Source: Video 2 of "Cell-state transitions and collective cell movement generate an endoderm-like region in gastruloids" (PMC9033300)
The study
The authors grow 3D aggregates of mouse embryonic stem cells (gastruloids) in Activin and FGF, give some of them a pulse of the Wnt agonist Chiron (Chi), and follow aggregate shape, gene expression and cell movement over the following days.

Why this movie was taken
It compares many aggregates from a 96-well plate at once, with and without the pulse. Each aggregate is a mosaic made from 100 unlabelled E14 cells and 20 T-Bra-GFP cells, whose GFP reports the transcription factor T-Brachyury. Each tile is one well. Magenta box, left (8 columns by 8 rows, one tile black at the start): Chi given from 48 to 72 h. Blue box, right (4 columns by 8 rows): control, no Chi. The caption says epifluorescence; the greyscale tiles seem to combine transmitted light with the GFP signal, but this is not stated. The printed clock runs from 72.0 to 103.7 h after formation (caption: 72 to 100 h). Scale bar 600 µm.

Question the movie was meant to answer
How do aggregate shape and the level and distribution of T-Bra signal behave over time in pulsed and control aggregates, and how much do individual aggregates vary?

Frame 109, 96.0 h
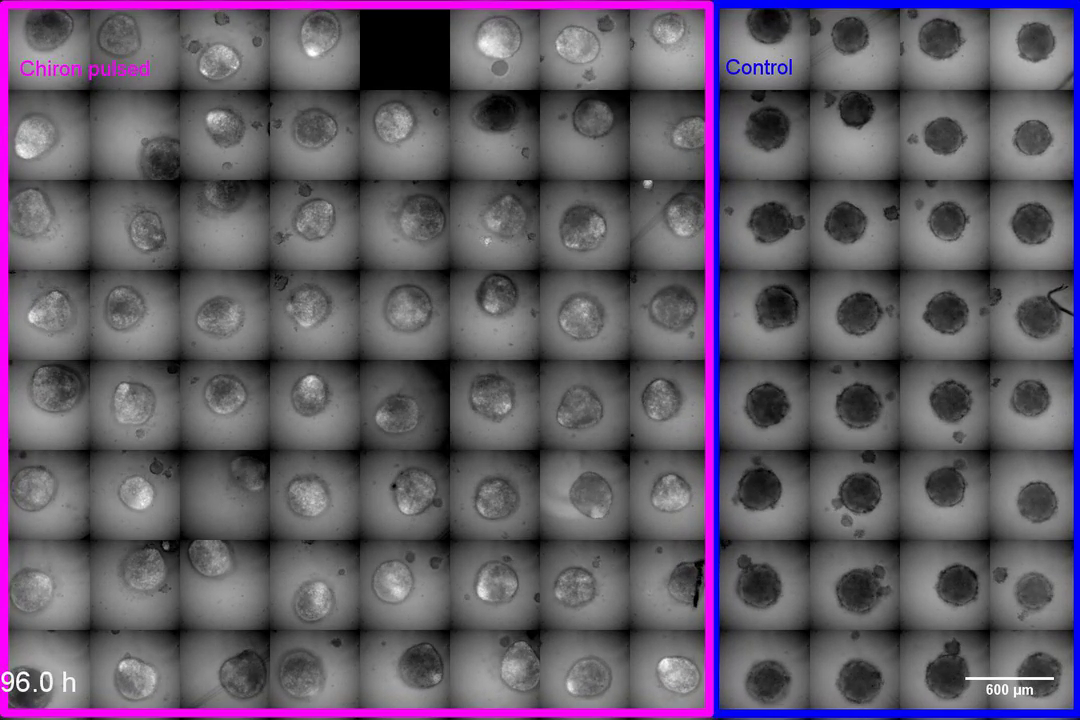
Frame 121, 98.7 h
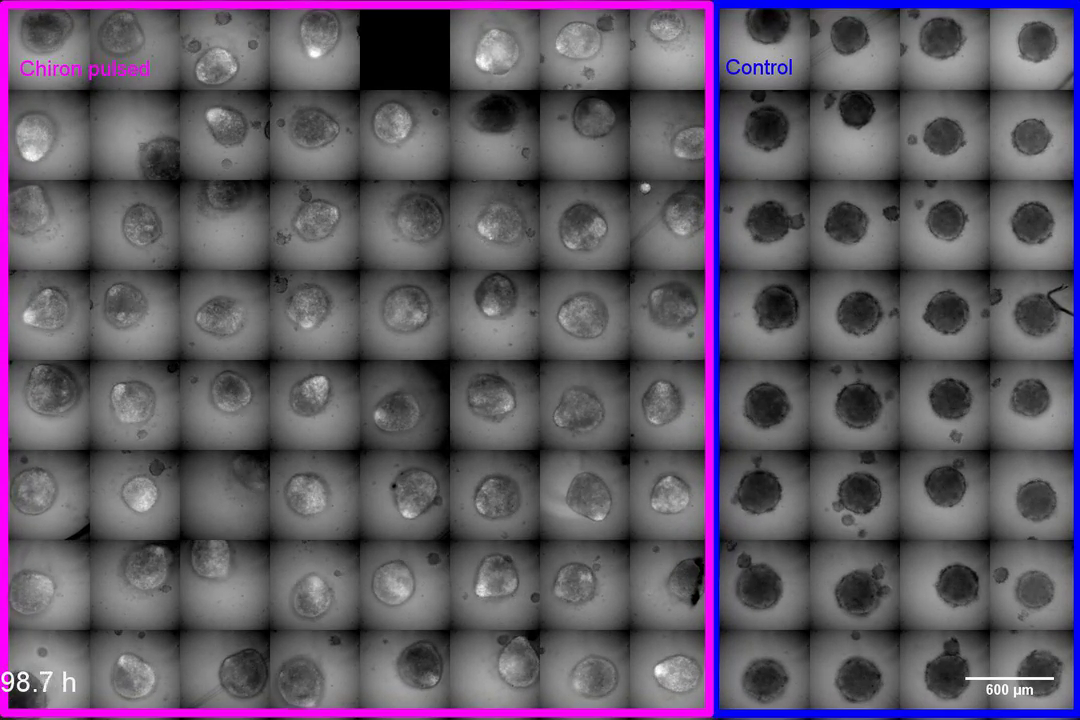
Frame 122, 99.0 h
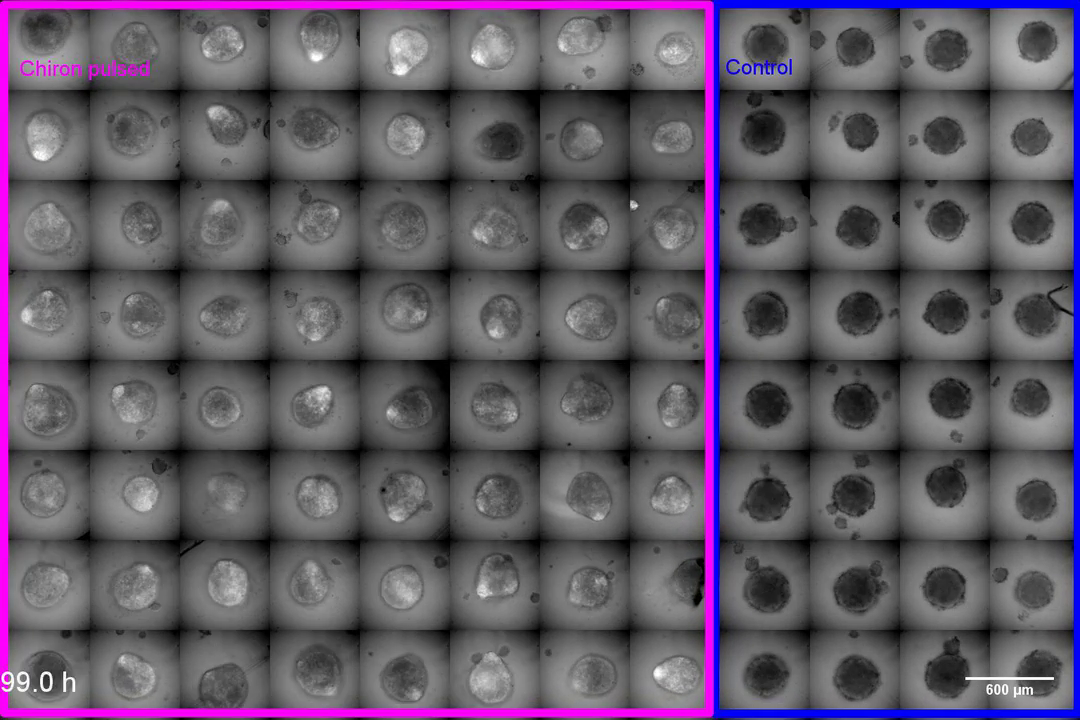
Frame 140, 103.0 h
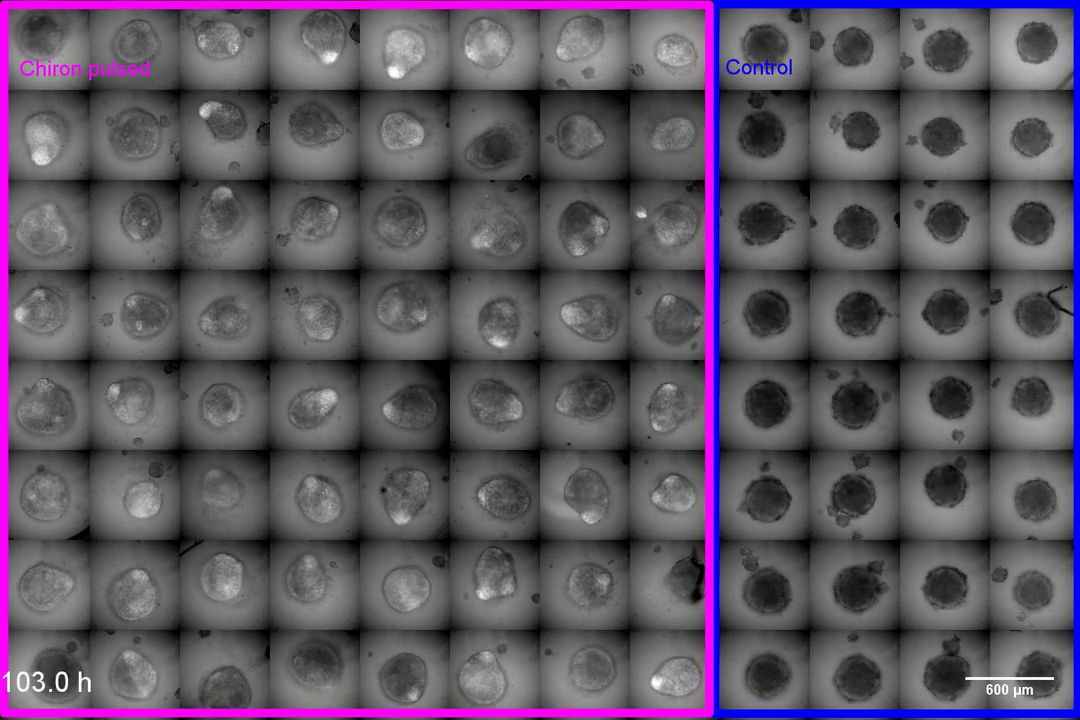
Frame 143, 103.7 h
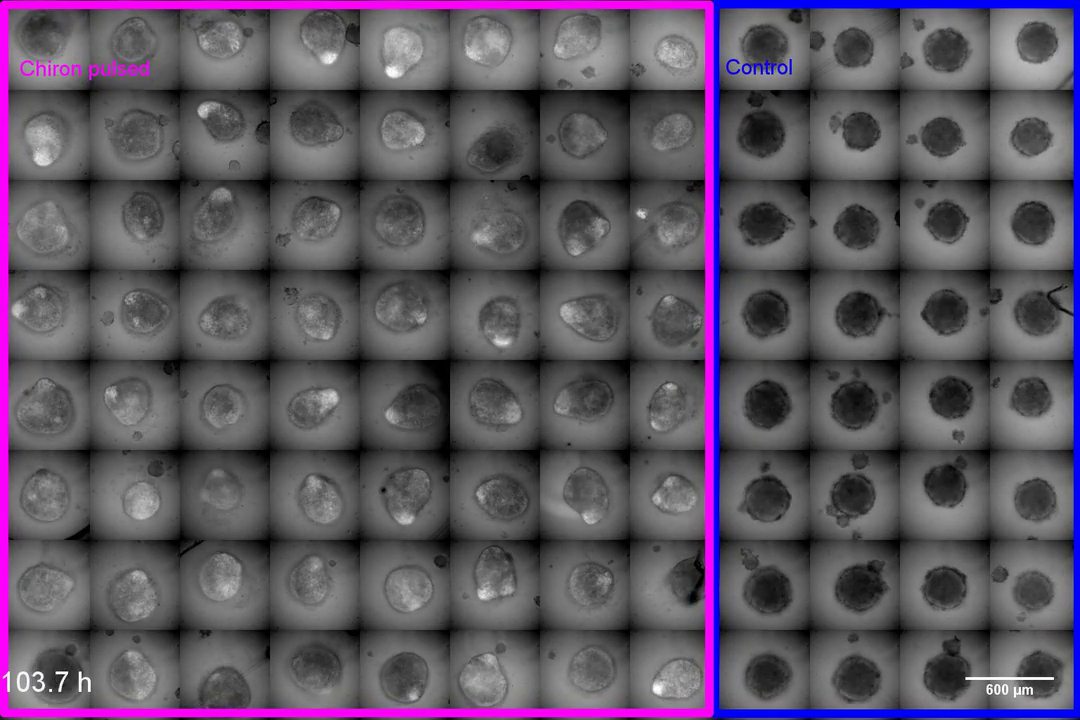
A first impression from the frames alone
A T-Bra-GFP pole appears on the flank where a small bright clump has just reached the aggregate. Seen: a small, very bright clump lies below this aggregate from about 81 h. At 94-96 h the aggregate tapers at the opposite, upper side. By 98 h the clump touches the lower-left flank, and by 98.7 h it is no longer separate. A bright patch and taper then sit on that flank and remain until 103.7 h, while the earlier apex is gone. Inference: fusion of a T-rich clump could seed or capture the pole, or the aggregate may have rolled so that its existing apex met the clump. If seeding is real, a few strongly T-positive or Wnt-secreting cells could bias where the posterior forms. The clump may instead be dead, autofluorescent debris.

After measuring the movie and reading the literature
Bright clump joins a pole already there
In one stem-cell aggregate a bright clump does reach the side that becomes the tail-like pole, but that side had already been brightening for about eight hours, so touching the clump cannot have started the pole.

What cannot be tested comes first. No graft can be made, the channels are merged so the clump's identity is unknown, and two attempts to score clump against pole bearing over the whole plate failed visual checking. The claim kept here is therefore narrow: in this one well, contact with the clump did not start the pole.

The clump and its arrival are real. It waits below the aggregate for about 15 hours, meets the lower flank at 98.0 h and is nearly lost in the outline by 98.7 h. An upper apex is visible beforehand and is lost around then.

The order of events defeats seeding by contact. Sector contrast of the lower-left patch climbs from 1.07 at 88.0 h to 1.26 at 92.0 h and 1.40 at 97.3 h, with the clump still detached, then reaches 1.48 at 98.7 h. About four fifths of the rise came first. A less local measure, half-to-half contrast, puts only about three fifths before contact, and lower-left brightness jumps at contact from 1.02 to 1.39. The right side brightens in the same frames (0.74 to 0.92), as refocus would give, but a small contact effect cannot be separated.

A roll of the apex onto the clump is also unlikely. Apex and patch coexist at frames 103-115, and a correlation method that recovers imposed turns finds only small in-plane rotation across contact, though the match there is weak (r 0.51). Tilt out of the plane remains untested.

Other wells give limited support. Of 3 other wells with a satellite contact, 0 form a new pole at the contact. In two of them, however, the final pole lies in a neighbouring sector, and I scored them by eye. In a further well a bright clump that never touches lies roughly opposite the bright side. Videos 3, 6 and 12 show poles with no evident clump contact, which shows that a clump is not needed, no more.

The paper already reports that T-Bra polarises before shape and that 18 of 64 aggregates in this movie have multiple poles (Fig 1G). This well fits that, with a probably incidental clump. Merging of separate T spots is known in another mouse system.

One point stays open: patch and clump bearings matched at 92 h (237 and 239 degrees), so a bias between two existing poles is not excluded. It was noticed after the fact in one well, and I rate it at 5%.

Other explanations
1. Contact seeds the pole: about 2%. Against: in this 1 well the patch precedes contact by about 8 h, and 0 of 3 other contact wells show a new pole there.
2. The apex rolled onto the clump: about 5%. Against: no large in-plane rotation, and apex and patch coexist at frames 103-115. The correlation across contact is weak (r 0.51) and tilt out of plane is untested, so tilt may explain part of the apex loss.
3. The clump acted at a distance, or contact tipped the choice between two poles: about 10%. For: bearings 237 and 239 at 92.0 h; apex loss near contact; neighbouring-sector poles in 2 of 3 contact wells. Against: noticed after the fact in one well; the bright clumps in row 4 column 4 and row 3 column 8 lie about 90 degrees from, or roughly opposite, the pole.
4. Image artefact makes the patch: about 3%. Against: a clear gap separates clump and patch, and the patch lasts for hours. Refocus probably does inflate the step at frames 116-118.
Live T-positive cells and dead, autofluorescent or refractile debris cannot be told apart.

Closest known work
Nearest: PMC9033300 (source, opened). Same movie; multiple T-Bra poles and T-Bra polarity before shape are reported. Left over as new: only the description of a clump reaching an existing pole in 1 well, with no shown effect.
PMC13752360 (opened, matched passages): T+ spots from dissociated mouse presomitic mesoderm form multiple poles and merge by coarsening; like the two-pole reading, but flat culture.
PMC5702072 (opened, matched passages): T/Bra polarises without localised signals; early long Chi gives multiple poles; no clump contact in the passages read.
PMC13160121 (opened, matched passages): WNT-activated human cells mixed in an aggregate segregate to one hemisphere on a random axis; deliberate signal-active cells, not a late clump.
PMC12621816 (opened, matched passages): modelling of gastruloid symmetry breaking; no clump grafting in the passages read.
PMC11607688 (opened, keyword search only): no match for fusion, seeding or mosaic.

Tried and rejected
Two automatic surveys of pole against satellite bearing across pulsed wells (a check crashed) were discarded: overlays showed outlines tracing poles, debris or tile borders. The p of 0.67 printed in a check is therefore not evidence, although it points away from an effect. The comparator wells were then chosen by eye and scored unblinded. The first clump detector failed on invalid pixels and was replaced; from frame 118 that one sometimes locks onto the patch, so contact time was read by eye. Cumulative rotation in a check was replaced by the control-tested comparison in a check.

